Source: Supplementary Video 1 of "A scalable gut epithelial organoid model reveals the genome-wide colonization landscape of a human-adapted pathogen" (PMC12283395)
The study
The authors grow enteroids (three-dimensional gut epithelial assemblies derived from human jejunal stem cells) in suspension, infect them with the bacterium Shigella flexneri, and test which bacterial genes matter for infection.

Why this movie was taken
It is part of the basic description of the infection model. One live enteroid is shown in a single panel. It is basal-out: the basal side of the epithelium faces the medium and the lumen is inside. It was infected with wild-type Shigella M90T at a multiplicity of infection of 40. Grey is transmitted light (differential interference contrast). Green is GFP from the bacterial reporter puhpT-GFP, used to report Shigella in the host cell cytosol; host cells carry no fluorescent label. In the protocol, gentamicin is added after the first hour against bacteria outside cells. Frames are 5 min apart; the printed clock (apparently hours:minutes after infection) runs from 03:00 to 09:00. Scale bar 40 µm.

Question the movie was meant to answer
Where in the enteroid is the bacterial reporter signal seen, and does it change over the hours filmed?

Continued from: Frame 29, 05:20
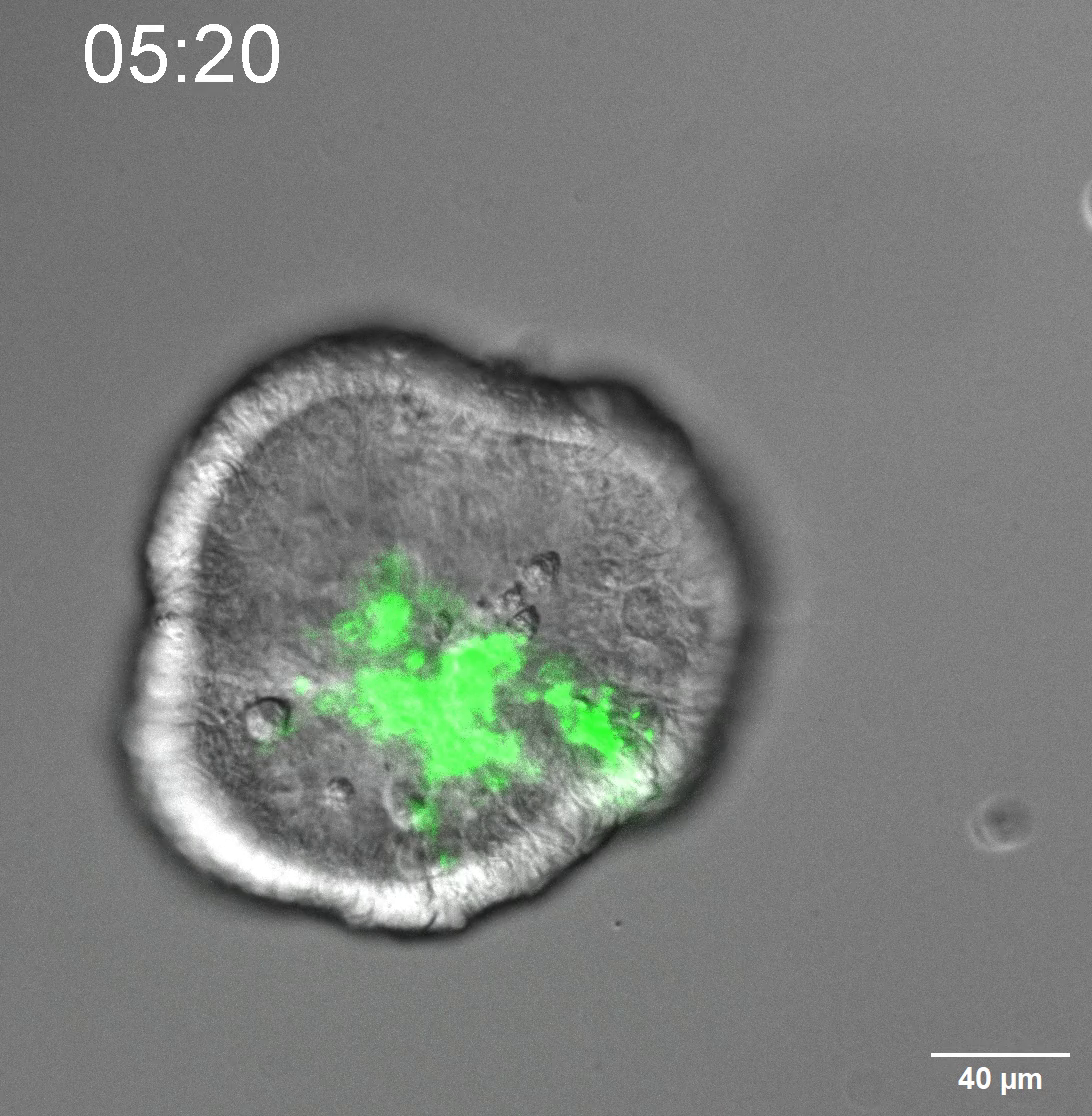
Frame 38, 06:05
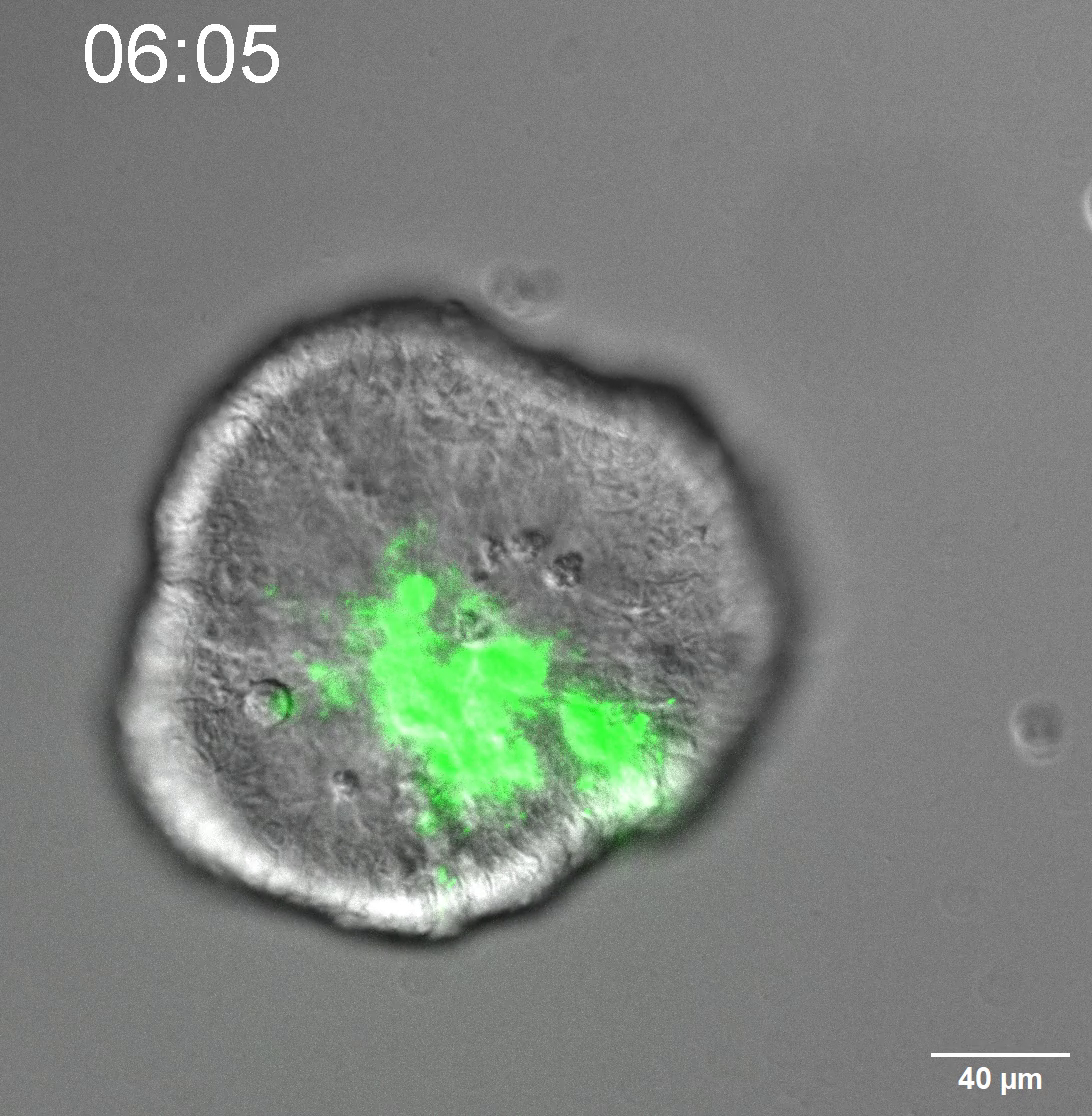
The separate infected sites are joining into one large region. The far-side lobe of bacteria fuses with the centre between 05:40 and 05:50, giving a mass about 75 µm long by 06:05. At the fold, bacteria fill a solid block about 30 µm wide, now almost touching the centre. Forty-five minutes allows about one doubling, so replication in already infected cells probably drives much of the filling. Fine streaks at the block's edge and faint spots toward the left wall fit short-range spread into neighbouring enterocytes, though saturation and overlap in depth blur the boundaries.

The granular material separates from the bright mass and shifts by roughly 5-12 µm after 05:35 while the bacteria keep their outline, so the earlier idea that it belongs to the adjoining infected cell is weakened. Loose shed debris in the lumen fits better, and by contrast most of the bacteria are probably fixed in the epithelial sheet. Bacterial signal also overlies one side of the round body, without proving that they are inside it.

The enteroid is inflating: its projected area grows by about 8% here and is 30% above its value at 03:00, and its outline is rounder. A rise this steady over three hours fits fluid filling the lumen better than tilt, although flattening against the dish is possible. The wall stays continuous, and the opposite half still lacks visible signal.

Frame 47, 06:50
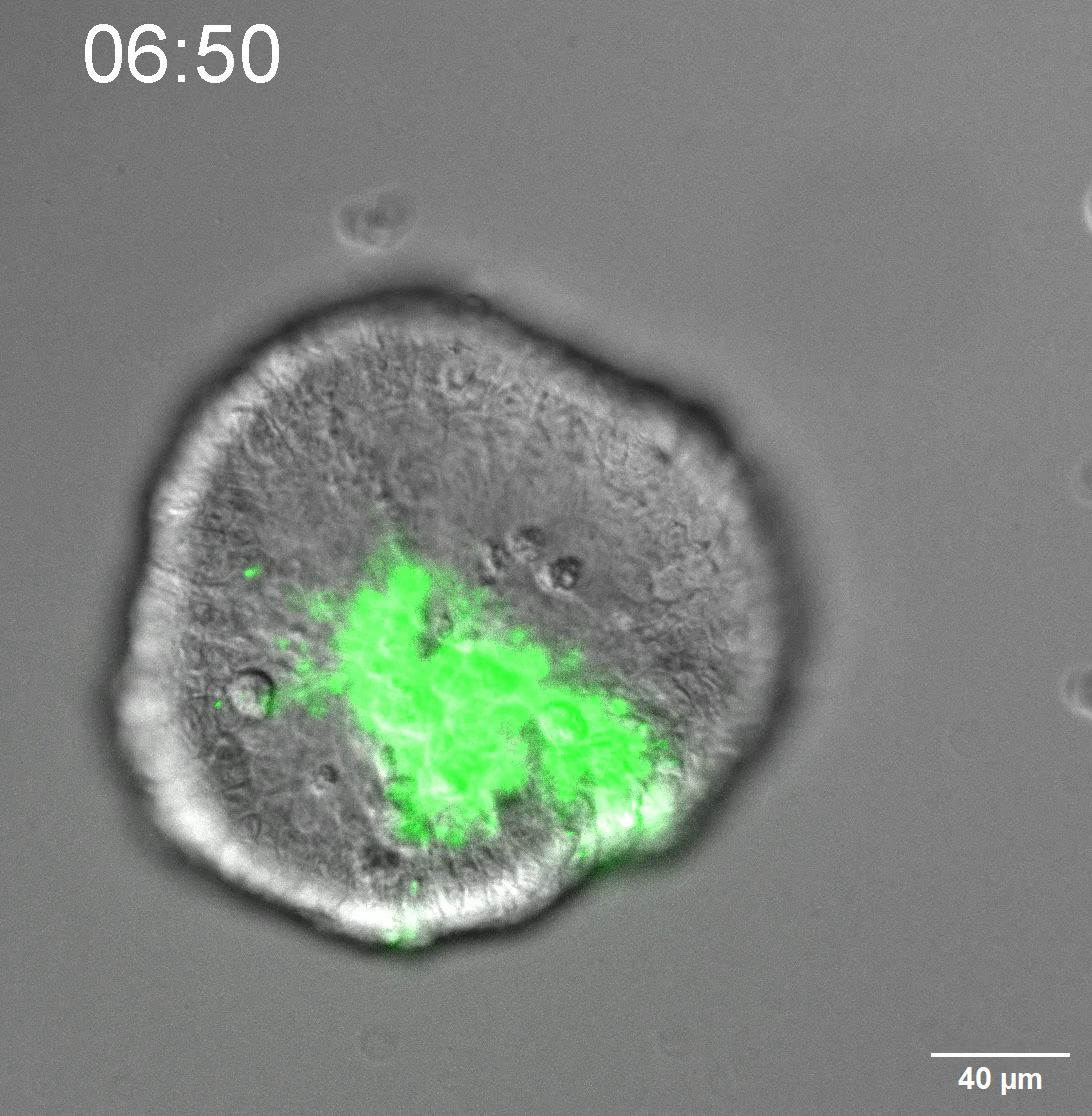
The two large infected regions now join: bacteria at the fold spread into finer clusters and, between 06:30 and 06:40, bridge the narrow gap to the centre, giving one territory about 110 µm long. The joint then widens to 06:50, leaving a dark pocket beside the fold. Forty-five minutes allows roughly one doubling, so replication probably supplies much of this mass, with short-range spread extending its ragged edge. A round outline about 10-12 µm wide within the fold region could be a swollen cell or vacuole.

Ahead of that edge, a faint spot near the left wall at 06:05 becomes a distinct rod-like signal a few micrometres long by 06:15 and persists, roughly 20 µm from the mass, probably one or two bacteria carried there by actin-based motility. At the lower wall, a thin track of bacteria reaches the basal edge from 06:20, consistent with movement along an enterocyte's height. The round body's signal fades, weakening the idea that it is infected.

The enteroid becomes rounder and its projected area about 4-5% larger as its upper indentation flattens, continuing the earlier inflation, probably by luminal fluid. Its wall stays continuous, and the opposite half still lacks visible signal.

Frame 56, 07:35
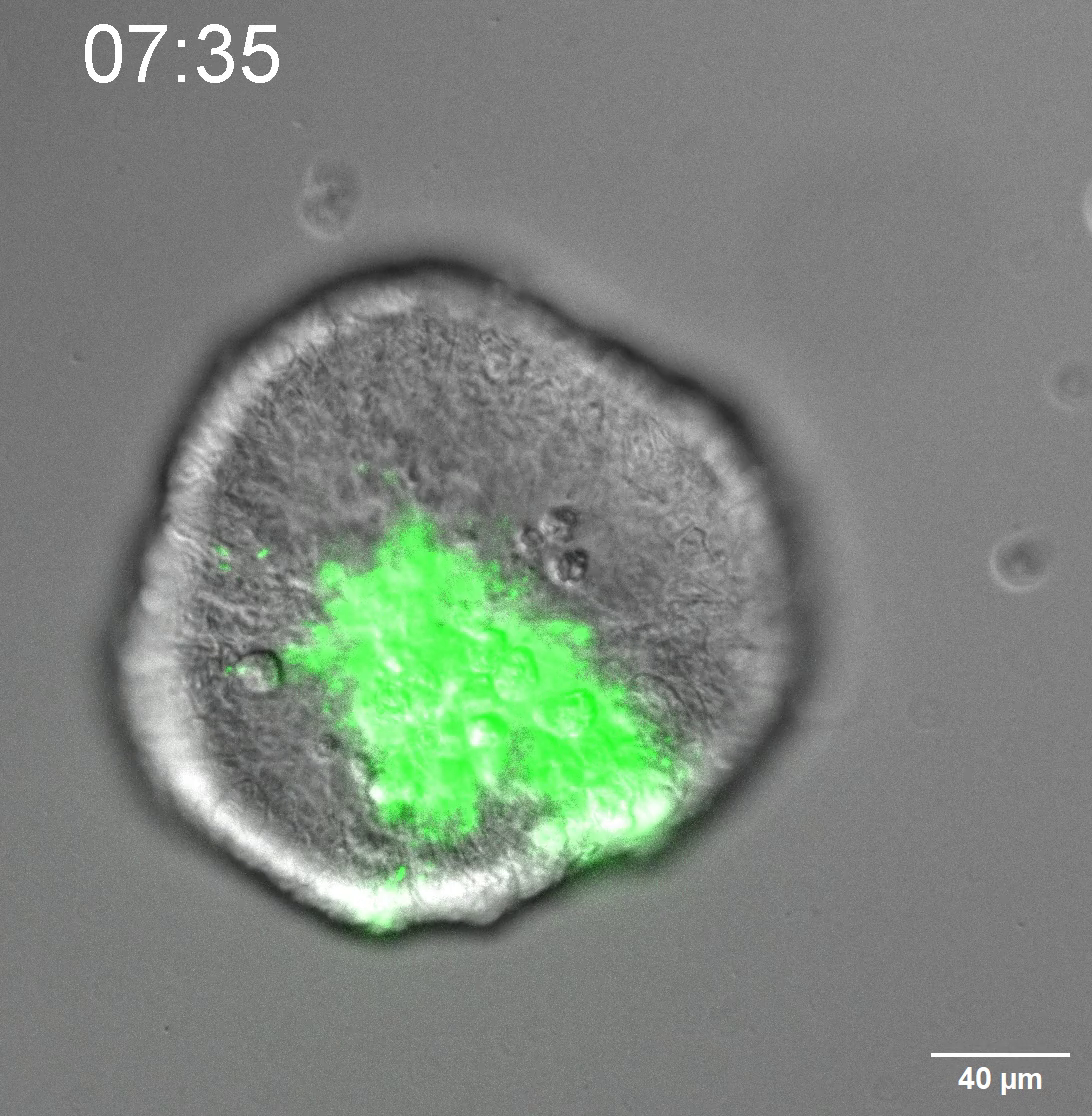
The infection now thickens more than it lengthens. Bacteria fill the notches between the central and fold regions, while the territory stays about 110-120 µm long. Its reporter-positive area grows by only about a fifth in 45 minutes, although Shigella could roughly double in that time. The brightest signal is saturated, so bacteria stacking up in occupied cells would go unseen, and the movie cannot tell packing from slowing growth. At the margins, shorter-range spread continues.

Several round outlines about 10-12 µm wide emerge inside the mass, the first clear by 07:00 and more by 07:35, joining the persistent one at the fold. They could be infected enterocytes rounding up as they die or prepare to be extruded, or vacuoles; no death marker distinguishes these.

Near the left wall, the isolated bacterial signal elongates around 07:05-07:10, separates into two spots by 07:15 and three by 07:20, consistent with division followed by actin-driven separation. A few bacteria also appear beyond the upper tip, probably new outposts. The lower-wall track brightens into larger spots, which suggests local multiplication. Most of the opposite half still lacks visible signal, and the wall remains continuous despite the heavy load.

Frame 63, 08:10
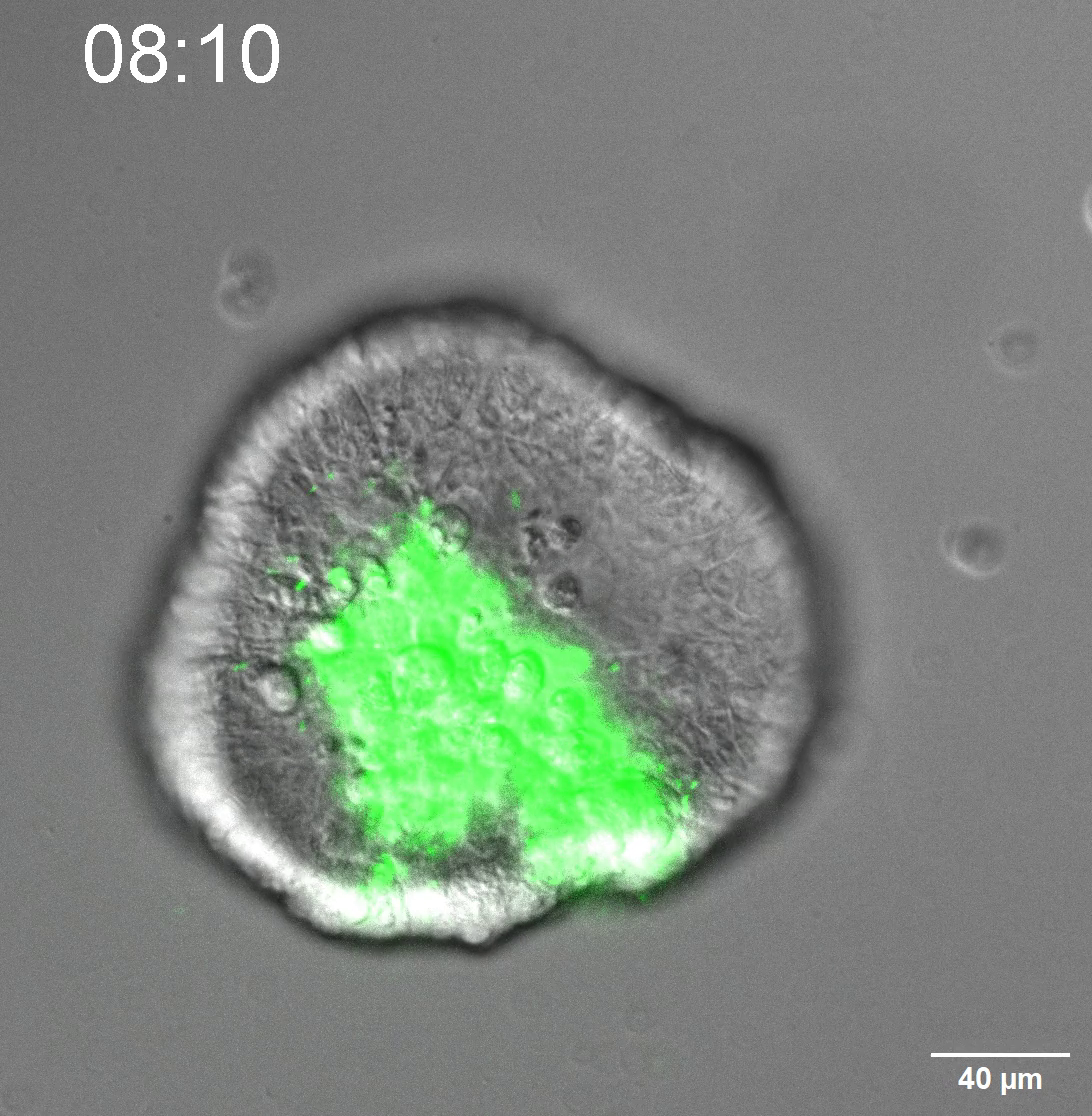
Infected epithelium is now probably rounding up at the edge of the bacterial territory, while the bacteria inside keep packing. A round body about 10-12 µm wide appears at the upper tip by 07:40 and persists; several more line the margin facing the left wall by 08:10, and one is filled with reporter-positive bacteria at 08:00-08:05. Dying or extruding enterocytes fit best, since epithelia commonly expel infected cells, but expulsion itself is not visible and vacuoles remain possible.

The territory barely lengthens over roughly one doubling time, yet its interior becomes more uniform and its ragged side toward the round body straightens, perhaps as bacteria fill cells up to their borders. Small bacterial spots multiply ahead of the upper and left edges, consistent with short-range spread.

Rod-like signals also appear in the medium just beyond the fold between 07:45 and 08:00, suggesting that a few bacteria escape basally; stable GFP cannot show whether they survive gentamicin. At the lower wall, bacteria fade from the basal edge and brighten apically, by movement or tilt. The wall shows no obvious breach.

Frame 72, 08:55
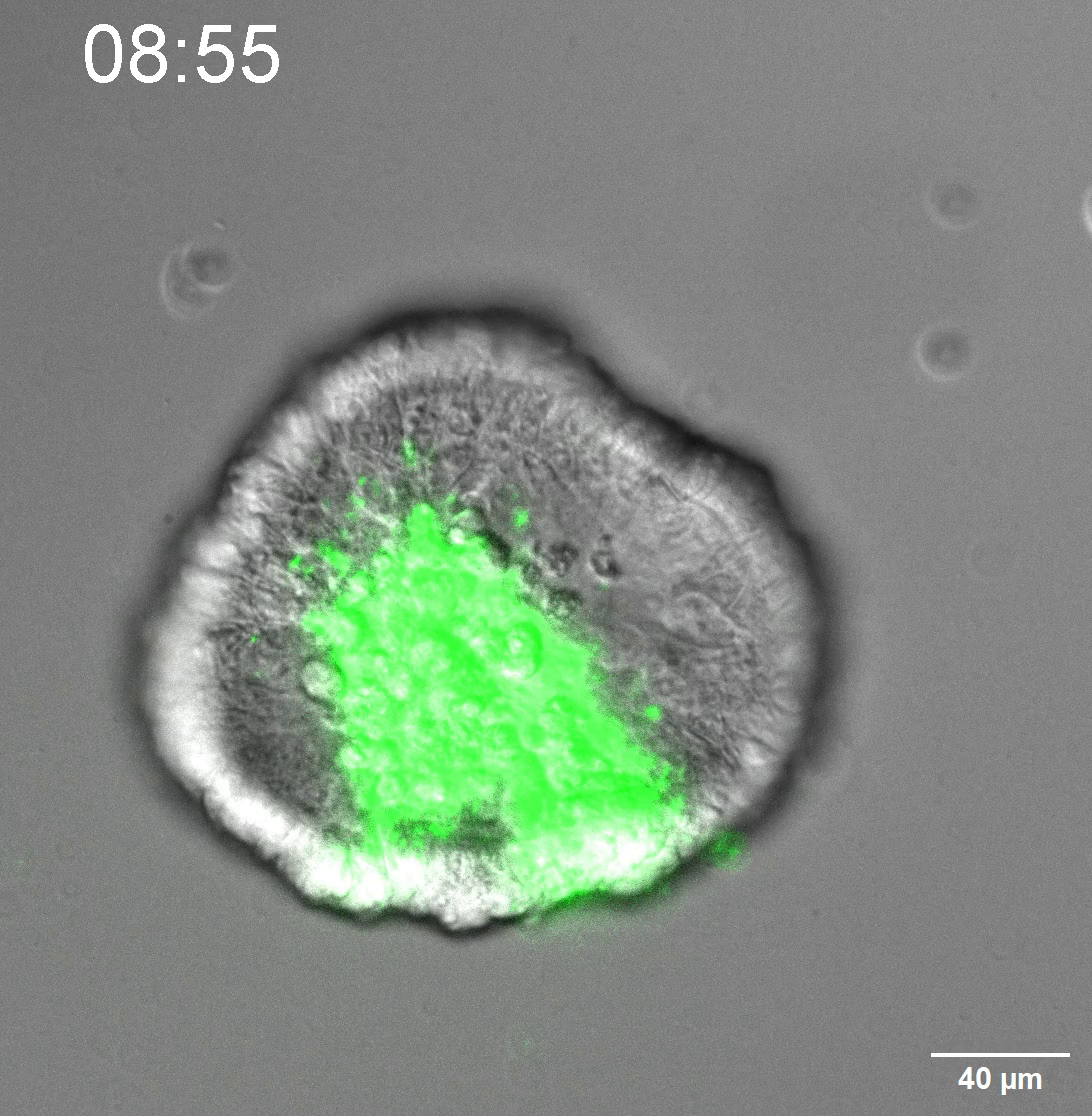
The infection keeps compacting inside its existing territory while seeding its edges. Bacteria near the lower wall join the main mass and only a small dark pocket remains beside the fold. The reporter-positive area grows by about 14% in 45 minutes, far less than a doubling, though saturation hides any further packing. Beyond the upper tip and toward the left wall, isolated bacteria become small clusters, and a focus on the side facing the unlabelled half, faint by 08:30, is distinct from about 08:40, consistent with short-range spread followed by multiplication.

A round body about 14 µm wide, previously apart from the mass near the left wall, moves about 10 µm against its edge between 08:15 and 08:20 and stays there, while rod-like bacteria close by keep their places. That mobility favours a shed or loosening cell in the lumen over a fixed vacuole, at least for this one. Outside the fold, a blurred reporter-positive clump appears at the basal surface by 08:25 and is about 12 µm wide once clear of the wall at 08:35-08:40. It then returns to the edge and slides along it, so it is only loosely held; it could be escaped bacteria or an expelled cell fragment.

The enteroid's upper indentation returns after 08:30 and its outline shrinks slightly, perhaps through luminal fluid loss or tilt. The wall shows no obvious breach, and most of the opposite half remains without signal.

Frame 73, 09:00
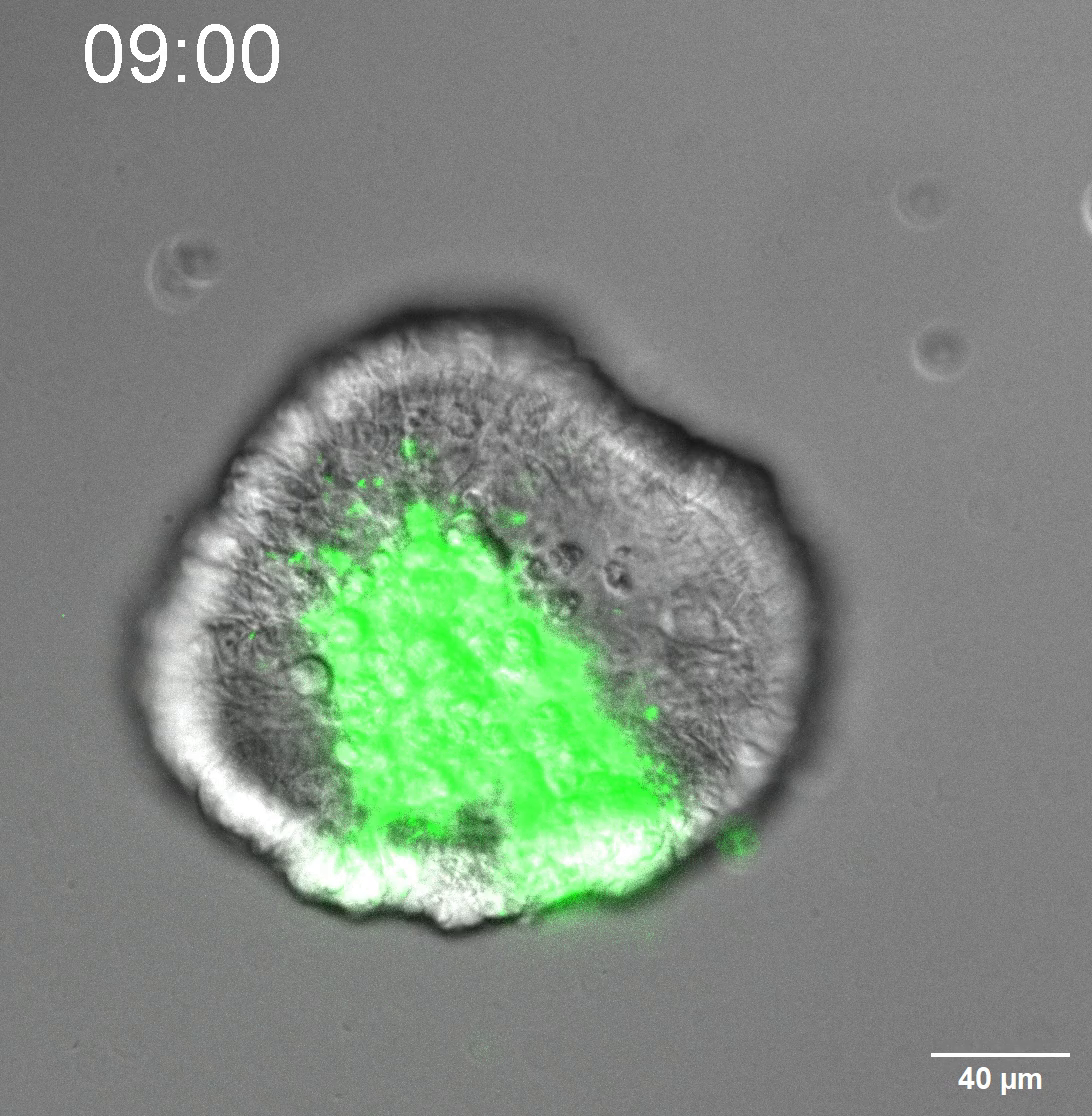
The infection ends the film much as it stood five minutes ago: bacteria still pack one territory about 120 µm long, and its borders, including the dark pocket beside the fold, hardly move. Ahead of the upper edge, a few bacteria change position or shape, now showing two neighbouring spots, as short-range motility or a slight focus change would produce.

Dark granular debris near the centre shifts by up to about 5 µm while the wall stays nearly still, supporting loose shed material in the lumen. The reporter-positive clump outside the fold slides about 3 µm along the basal surface and sits 2-3 µm farther from it. It made a similar excursion at 08:40 and came back, so it is loosely held rather than clearly detaching.

Over six hours, scattered foci became one contiguous territory while most of the opposite half stayed without signal. That favours local multiplication and short-range spread over repeated new invasion from the medium, consistent with gentamicin protection and with rare entry followed by lateral expansion in related human enteroid infections (PMC12239579). The wall shows no obvious breach in this plane; whether the packed cells are alive remains unknown.

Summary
In this enteroid, *Shigella* turns a few infected sites into one large territory, probably within the epithelium. In known biology, basolateral entry, vacuole escape, cytosolic replication and IcsA-driven actin motility carry bacteria from cell to cell; uhpT-driven GFP reports cytosolic exposure. At 03:00, reporter-positive bacteria form scattered foci in one half of the enteroid. By 04:05 they make a loose central patch and a separate chain at the lower fold, which travel with the tissue as it drifts and turns by about 60 degrees up to 04:40. The centre becomes dense by 04:40. Between 06:30 and 06:40 the two regions join, and by 06:50 the territory is about 110 µm long. It then mainly fills in and broadens, reaching about 120-130 µm by 09:00, with small outposts ahead of its edges. Replication and GFP accumulation probably supply most of the brightening, and short-range spread the advancing margins. Round bodies 10-14 µm wide appear in and beside the territory, probably infected cells rounding up or shed. Meanwhile the enteroid unfolds and inflates: its projected area grows by about 37% to 07:25, probably as fluid fills the lumen, then falls by about 7% by 09:00. The outer wall shows no obvious breach.

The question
The reporter signal lies almost entirely within the enteroid's outline, concentrated in one half, and it increases strongly. Its area rises about ninefold from 03:00 to 04:05, threefold more by 05:20, nearly twofold more by 06:50 and by about half again to 09:00, when it covers about 30% of the projected area. The single step at 05:10 is inflated because the field was re-centred, and the brightest signal later saturates. The location is answered only partly. Signal overlapping the wall at the fold fits bacteria inside epithelial cells. The central mass is probably epithelium seen face-on, above or below the focal plane: it keeps its place in the tissue while debris and a round body in the lumen shift by 5-12 µm. Without host labels or depth, and with stable GFP, current cytosolic residence and cell-to-cell passage are inferred, not seen. The companion film of this model, at higher magnification, does show bacteria within the wall, with passage between neighbouring cells marked by its authors.

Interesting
First, most of the opposite half stays without signal through 09:00, while outposts form near existing edges. This suggests that successful early entry is rare and later spread local, as in related enteroid work where rare invasion is followed by IcsA-dependent lateral expansion (PMC12239579); I am fairly confident of the pattern, less of the cause. Mixed differently coloured strains, an icsA mutant and three-dimensional imaging would test it here.

Second, the front slows while round bodies accumulate inside and along it: the territory's equivalent radius grows by about 10 µm per hour between 05:10 and 06:05, but by about 4-5 µm per hour after 07:35. Extrusion or death of infected enterocytes might slow the front while the wall stays sealed. In related enteroids the effector OspC3 delays such death long enough for spread (PMC12239579). Confidence is low, because vacuoles, focus, tissue stretching and signal saturation could mislead. Membrane and death dyes, with extrusion or caspase inhibitors, would help.

Third, rod-like signals appear outside the fold at 07:45-08:00, and a reporter-positive clump sits loosely at the basal surface from 08:25 to 09:00, moving out, back and along it. Bacteria or cell fragments may be leaving basally; confidence is moderate for their presence and low for the route. Viability dyes, a basal membrane label and plating of the medium with and without gentamicin would test this.

